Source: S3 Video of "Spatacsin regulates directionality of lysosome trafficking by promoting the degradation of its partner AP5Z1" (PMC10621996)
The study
The authors use mouse brain extracts, mouse embryonic fibroblasts and cultured mouse cortical neurons to ask what spatacsin does for lysosomes. Spatacsin is the protein encoded by Spg11, and its loss causes hereditary spastic paraplegia type SPG11.

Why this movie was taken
It is the knockout half of a pair; the companion movie shows an Spg11+/+ (wild-type) fibroblast. Here an Spg11-/- mouse embryonic fibroblast, which lacks spatacsin, expresses Lamp1-mCherry, a marker of late endosomes and lysosomes (the paper calls them all lysosomes), shown in green. Magenta marks objects detected as tubular lysosomes, a software overlay rather than a second fluorescent marker; in its methods the paper defines these by elongated shape (low circularity, high eccentricity, width/length criterion). Single panel, live spinning disk confocal imaging at 37°C. The caption gives one frame every 750 ms, and the file has 72 frames, so about 54 s if every frame is kept; playback is sped up 4.5 times. No clock is printed. Scale bar 10 µm.

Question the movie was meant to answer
In a cell without spatacsin, what shapes do lysosomes take, and how do the tubular and round ones move over time?

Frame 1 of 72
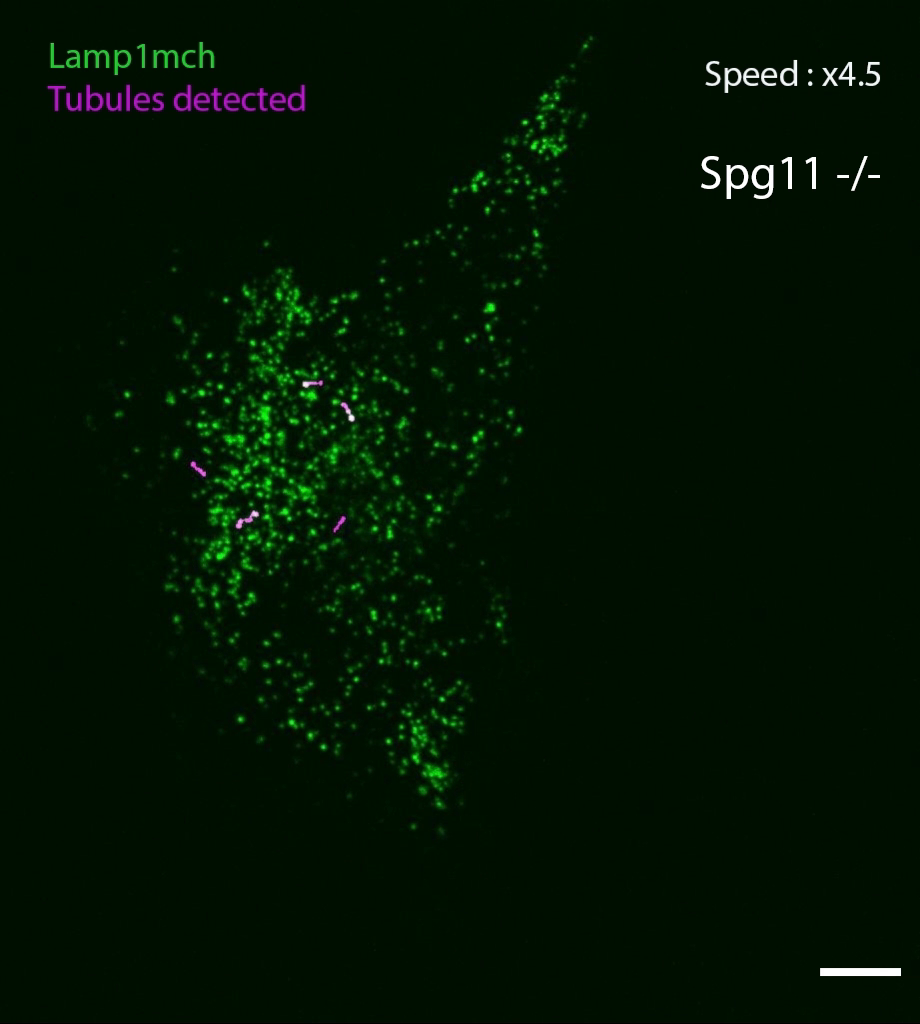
This fibroblast's lysosomes are degradative, membrane-bound organelles that also act as a recycling network. Their Lamp1-coated membranes fuse, split and send out narrow tubules. From work in other cells, kinesin motors pull such tubules out along microtubules, dynein carries lysosomes back toward the cell centre, and scission of tubules returns membrane to the pool, as in lysosome reformation after autophagy. Spatacsin has been implicated in that reformation. This cell lacks it, so the movie probes what shapes lysosomes take and how they move without it.

At the start, the lysosome population is overwhelmingly punctate: many hundreds of small, separate Lamp1-mCherry spots are packed most densely through the cell body, and others extend into the tapered protrusion and the opposite end of the cell. The supply of lysosomes to the periphery is therefore not abolished. Only five objects meet the tubule criterion, all in the cell body and each roughly 2–3 µm long. Some look beaded, so they could be true tubules with swellings or neighbouring round lysosomes that confocal resolution merges; movement as one unit would favour the former. A single frame shows neither motility nor tubule lifetime, and whether five is few needs the wild-type cell.

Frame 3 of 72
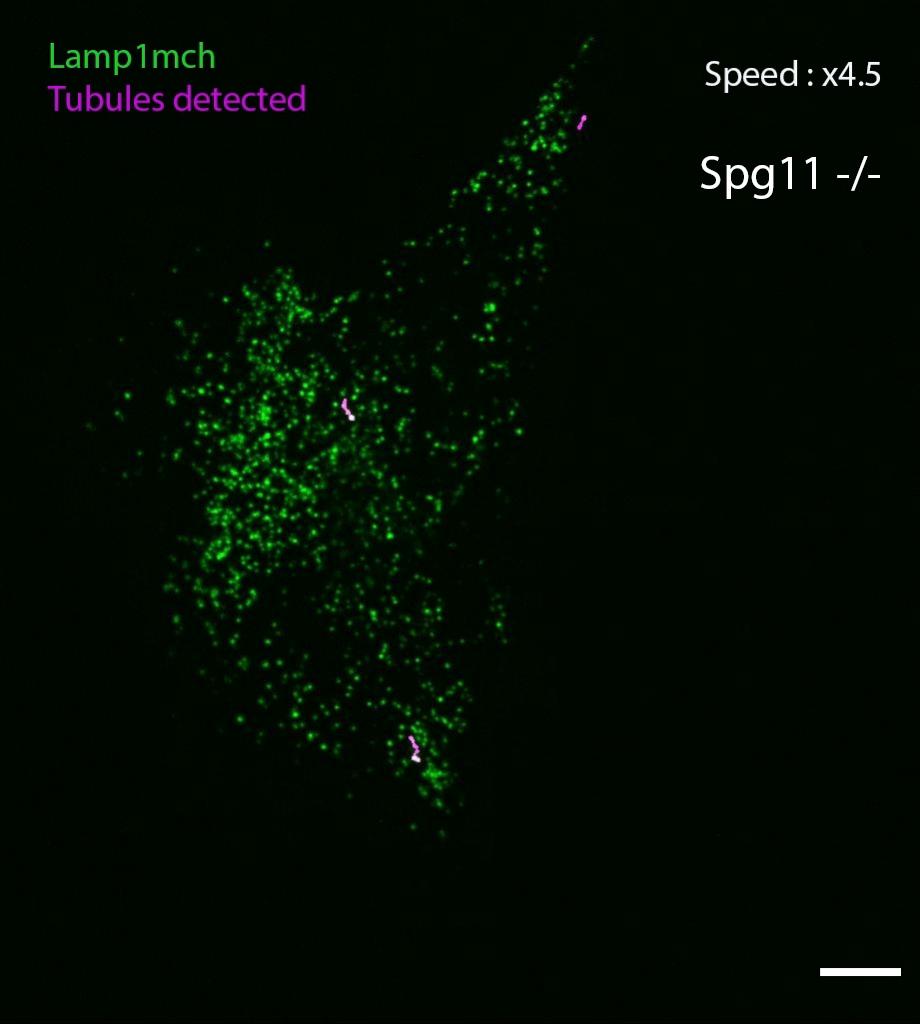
Over about 1.5 s, most of this cell's lysosomes stay nearly in place. The brighter puncta in the protrusion and along the cell's edge keep their positions and neighbours. A sustained motor-driven run at about 1 µm/s, typical of lysosomes in other cells, would carry one some 1.5 µm in this time. Most are therefore probably tethered, pausing or jiggling in crowded cytoplasm, although the dense cell body could hide individual runs.

Objects meeting the tubule criterion fall from five to four to three, but this is not evidence that tubules are being lost. The bead-and-tail object in the central cell body drops out and is detected again 0.75 s later in almost the same place and shape, so it probably wavered around the detection threshold. Another object at the protrusion's edge holds still across two consecutive frames. This persistence fits short, stationary tubules, but adjacent round lysosomes that stay put would look the same. None visibly elongates or divides.

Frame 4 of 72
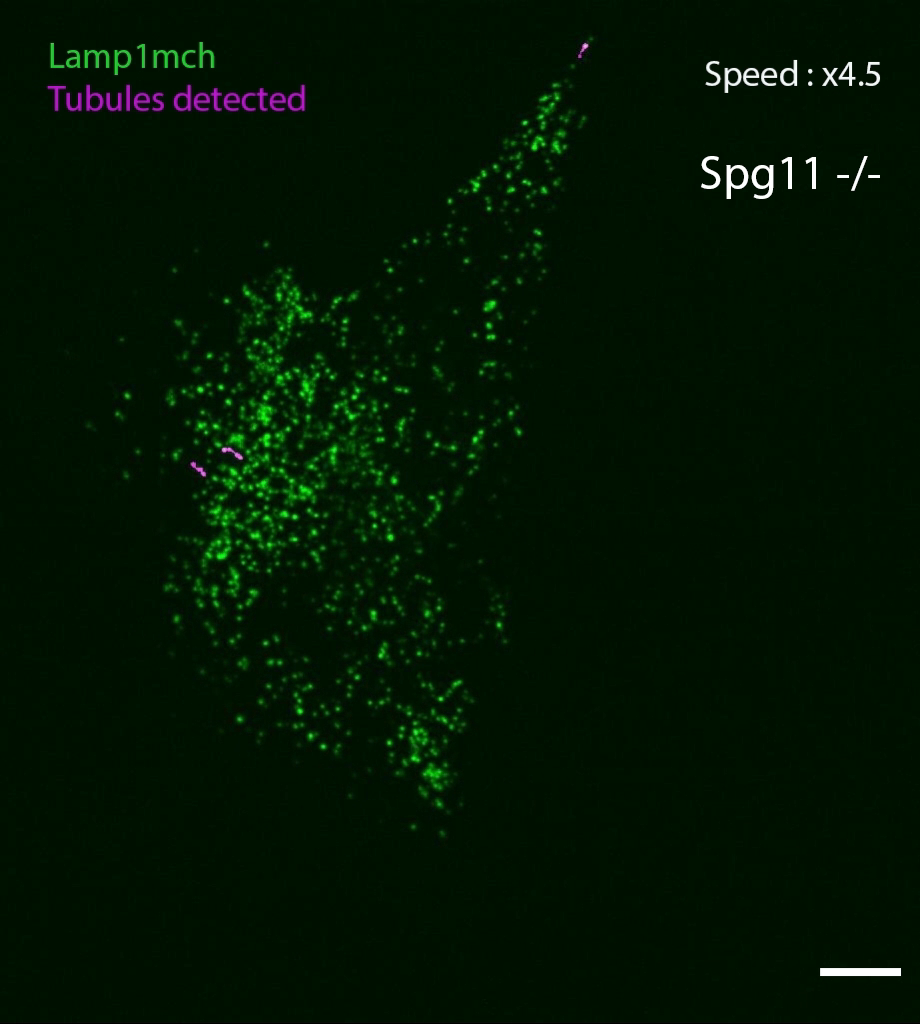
Lysosomes in this knockout cell remain overwhelmingly punctate and mostly stay in place over 0.75 s; the protrusion and cell edge keep nearly the same pattern of Lamp1-positive spots. Three objects again meet the tubule criterion. None was flagged in the frame before, but one at the cell body's edge is the slender rod about 2.4 µm long that was flagged in the first two frames, and a faint rod stayed visible at its site when it was not detected. It is probably a short, stationary tubule wavering around the detection threshold.

The other two, one at the protrusion's tip and one near the edge of the cell body, are new, and neither is a tubule that travelled. The tip object lies about 9 µm from the one flagged earlier along the protrusion, a jump that would need about 12 µm/s, well beyond typical lysosome motor speeds, and Lamp1 spots already lined the tip. The earlier protrusion object has not been cut or carried away either: a short rod is still visible at its old site. Losing a detection therefore need not mean losing a tubule.

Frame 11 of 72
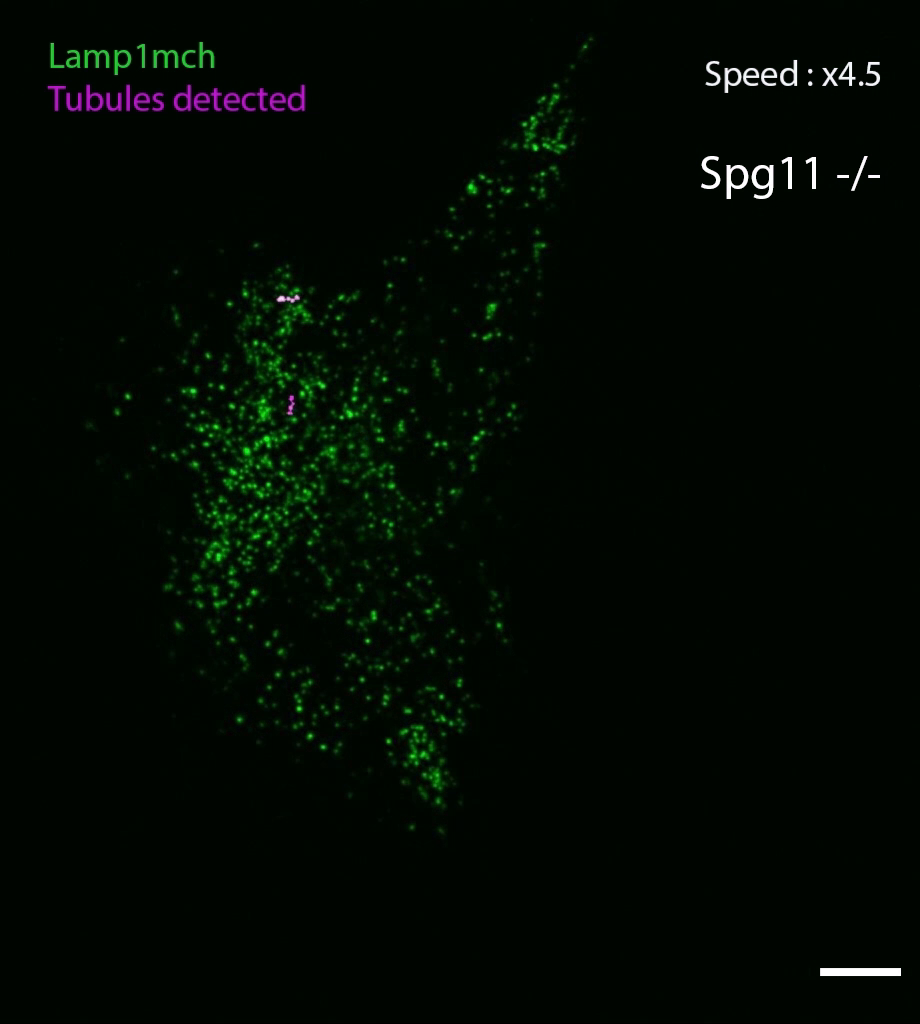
Without spatacsin, this cell can still draw a lysosome into a tubule and shift it. At the sparse cell margin, a lysosome that began as a bulb with a short tail slims into a nearly even tubule about 3 µm long. It meets the criterion in two consecutive frames (5.25 and 6 s), and in the following 1.5 s its middle shifts about 1 µm outward along its own axis. Motor pulling is a likely cause; few neighbours lie close enough to mimic it.

Other detections fluctuate between two and five and mostly change place. Two recur where they were: the rods at the cell body's edge and in the protrusion are flagged once more, 1.5 and 2.25 s after their last detections, and stay visible in between. Both have lost their form by the end. The two objects now flagged are beaded, 2–3 µm long and lie among dense puncta, so they could be aligned round lysosomes.

Just over half of the well-separated puncta remain within about 0.5 µm of their places over 5 s. Some do travel: one round lysosome near the protrusion's base runs about 3.5 µm toward the cell body at nearly 1 µm/s and stops, as dynein transport would produce. No scission is visible.

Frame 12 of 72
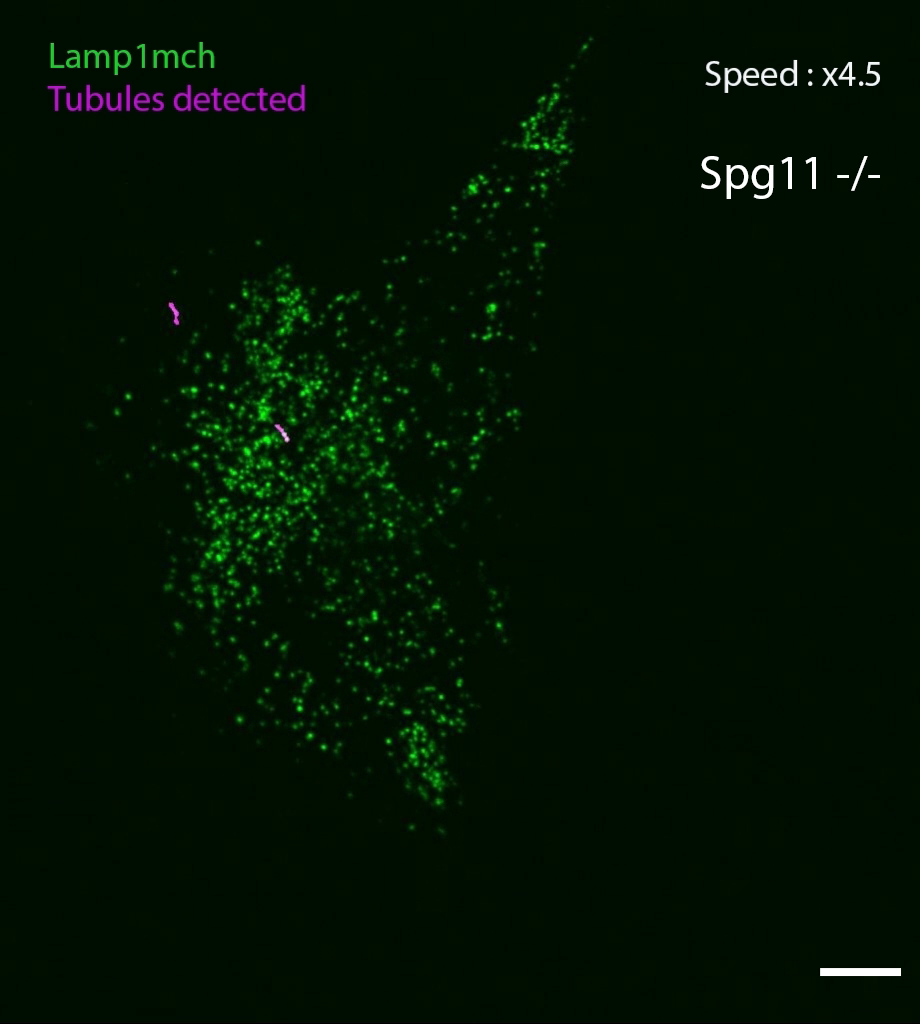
Most lysosomes in this knockout cell again hold their places over 0.75 s, while the sparse cell margin keeps its real tubule. The slim Lamp1 object there, visible but unflagged in the frame before, meets the criterion again as a gently bent, nearly continuous structure about 2.5–3 µm long. It lies about 1.6 µm farther out than when it was last flagged 2.25 s earlier, so a tubule has moved along its own axis at about 0.7 µm/s, compatible with a motor pull. Only about 0.5 µm of that falls in this last step. With few neighbours, it is unlikely to be a chance row of round lysosomes, and its length has barely changed.

The two beaded objects flagged before are no longer detected. Separate puncta remain where the upper one lay, favouring aligned round lysosomes there, although fragmentation cannot be excluded. The newly flagged object deep in the cell body lies about 3.5 µm from the lower one; travel would need nearly 5 µm/s, so it is probably a different object. The count stays at two.

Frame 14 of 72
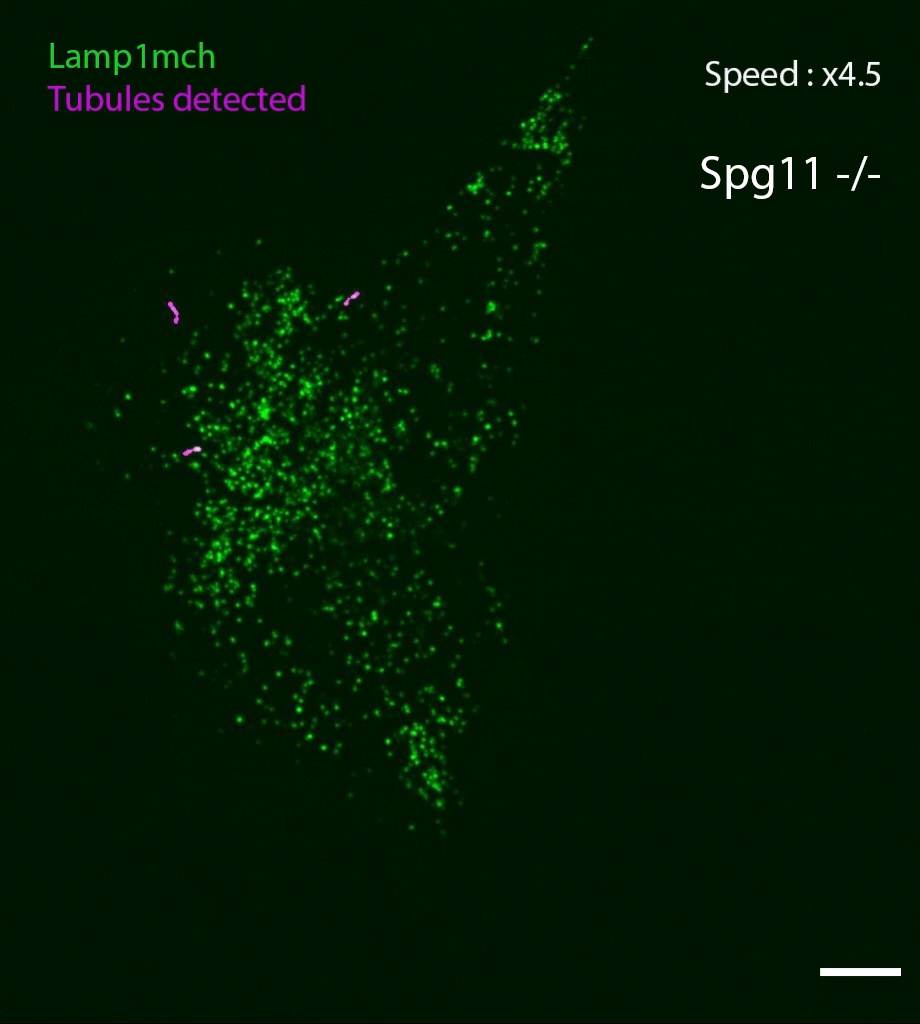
The lysosome at the sparse cell margin now looks more like a real tubule, although one that is neither growing nor travelling. It stays bent, about 2.5 µm long and in the same place through three consecutive frames (1.5 s). A chance row of independently jiggling round lysosomes would be less likely to keep that shape. This supports pre-existence over rapid extension, and the tubule is probably anchored or paused.

The other detections fit grouped round lysosomes better. Two beaded objects, each about 4 µm end to end, appear in the upper cell body and in the cluster at the end opposite the protrusion, then are gone 0.75 s later. Growth on that scale would need more than 5 µm/s, and separate puncta occupy the cluster before and after, so neighbours probably merged briefly in the segmentation. Two new objects of about 2 µm, at the cell body's edge and near the protrusion's base, remain ambiguous. The surrounding lysosomes largely hold position, and no scission is visible.

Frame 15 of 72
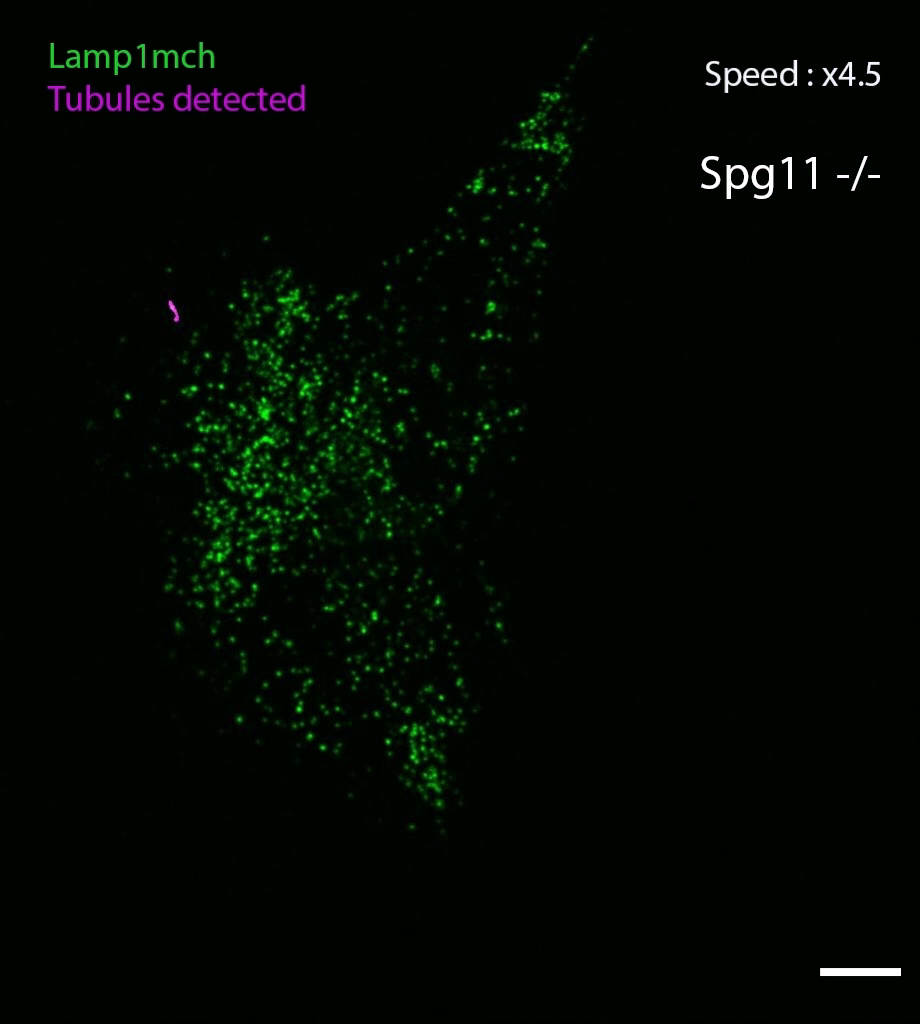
The elongated lysosome at the sparse cell margin outlasts the other detections, keeping its place, bend and roughly 2.5 µm length through a fourth consecutive frame (2.25 s in all). That strengthens the case for a stable, probably anchored tubule and shows that this spatacsin-null cell can probably still hold lysosomal membrane in tubular form. It neither extends nor divides.

The two ambiguous objects drop out together, leaving it the only detection. Separate Lamp1 puncta occupy both sites, at the cell body's edge and near the protrusion's base, so each was more likely a pair or row of round lysosomes; scission within 0.75 s is possible but was not caught.

Most puncta hold position, but an isolated one beyond the cell body appears displaced by about 1 µm. If it is the same lysosome, its speed of a little over 1 µm/s fits motor-driven transport, though one step cannot establish a directed run.

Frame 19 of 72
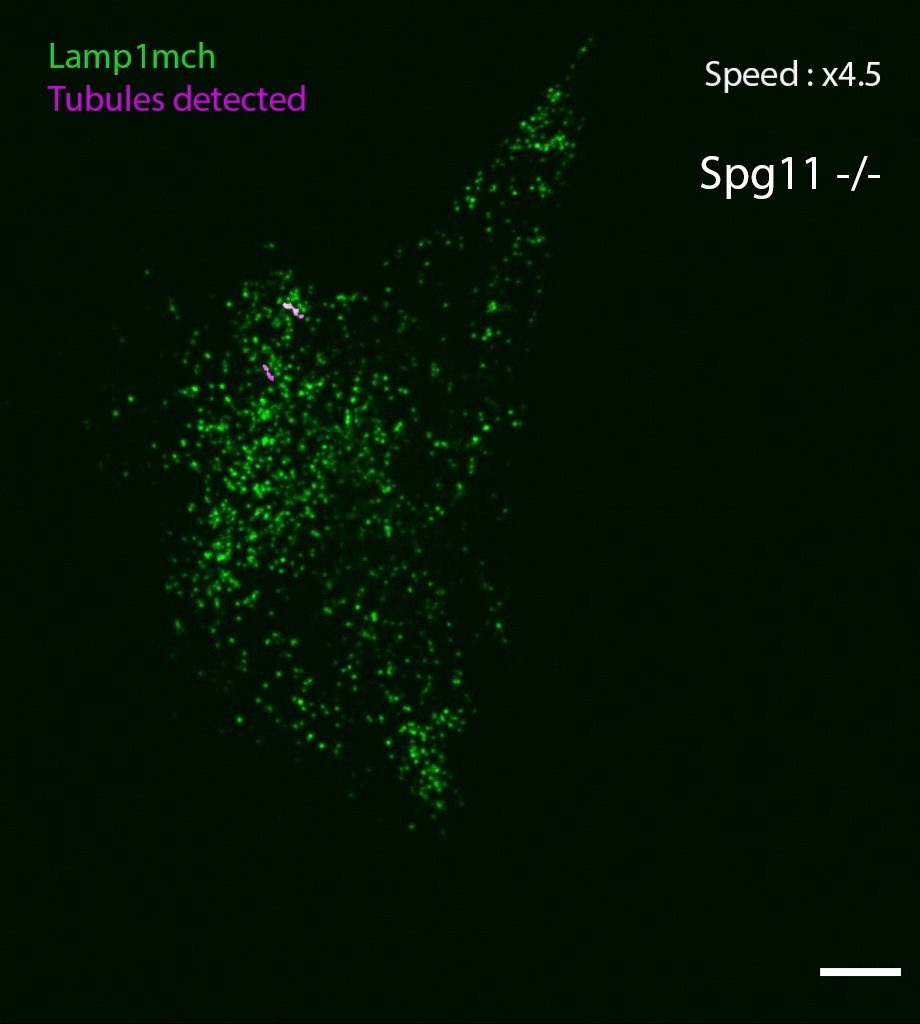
The tubule at the sparse margin is still there, but its membrane has redistributed. Just after it drops out of detection, a bright swelling sits in its middle with a thin arm on either side. Its whole extent is still close to 3 µm and its place has barely changed, so lysosomal membrane has gathered into the centre rather than been cut away.

Two other objects last beyond a single frame without travelling. One in the end cluster holds its place for 1.5 s, and one in the central cell body persists for two frames, appearing to shorten from about 4 to 3 µm. That could be slight retraction or a neighbouring round lysosome leaving the outline; both are then lost from detection. The two beaded objects now flagged in the upper cell body cannot be traced to parents.

Outside the cell body, motor transport is clear in both directions. One isolated lysosome jumps about 2.4 µm outward within 0.75 s, then barely creeps. A fainter one runs about 4 µm inward in 2.25 s, nearly 2 µm/s, and ends beside a brighter lysosome. Kinesin- and dynein-driven runs with pauses fit these, against a largely stationary population.

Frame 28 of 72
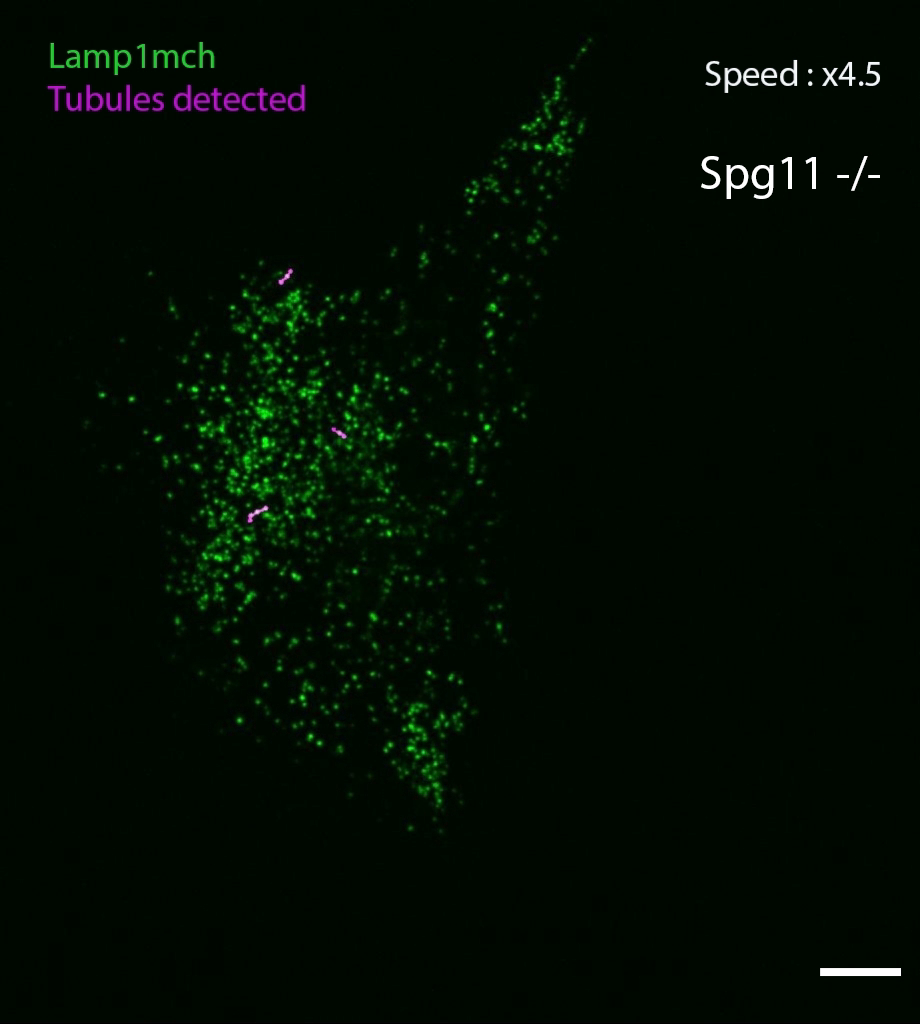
Without spatacsin, this cell still shows only a few candidate tubules at a time among hundreds of round lysosomes. Over 6.75 s, detections range from none to five and end at three, with no sustained gain or loss.

The most stable true tubule remains the one at the sparse margin. It is flagged once, but in nearly every frame it shows the same central swelling with an arm on either side, about 3 µm from end to end, so it is long-lived and anchored. At the upper edge of the cell body an object about 2.4 µm long is detected repeatedly at one site and angle. When it is not flagged, separate beads with a side branch are resolved there, so a tethered group of round lysosomes fits better than one tubule. Another bent object deeper in the cell body is flagged three times at one site over 3 s, with puncta in a row between detections. None visibly divides.

Round lysosomes are partly mobile: about half of the well-separated ones are still within 0.5 µm of their places. One in the lower cell body runs about 4.5 µm inward at about 1 µm/s and stops. An isolated one outside the cell body ends nearly 3 µm farther out, a net 0.4 µm/s that suggests motor steps and pauses.

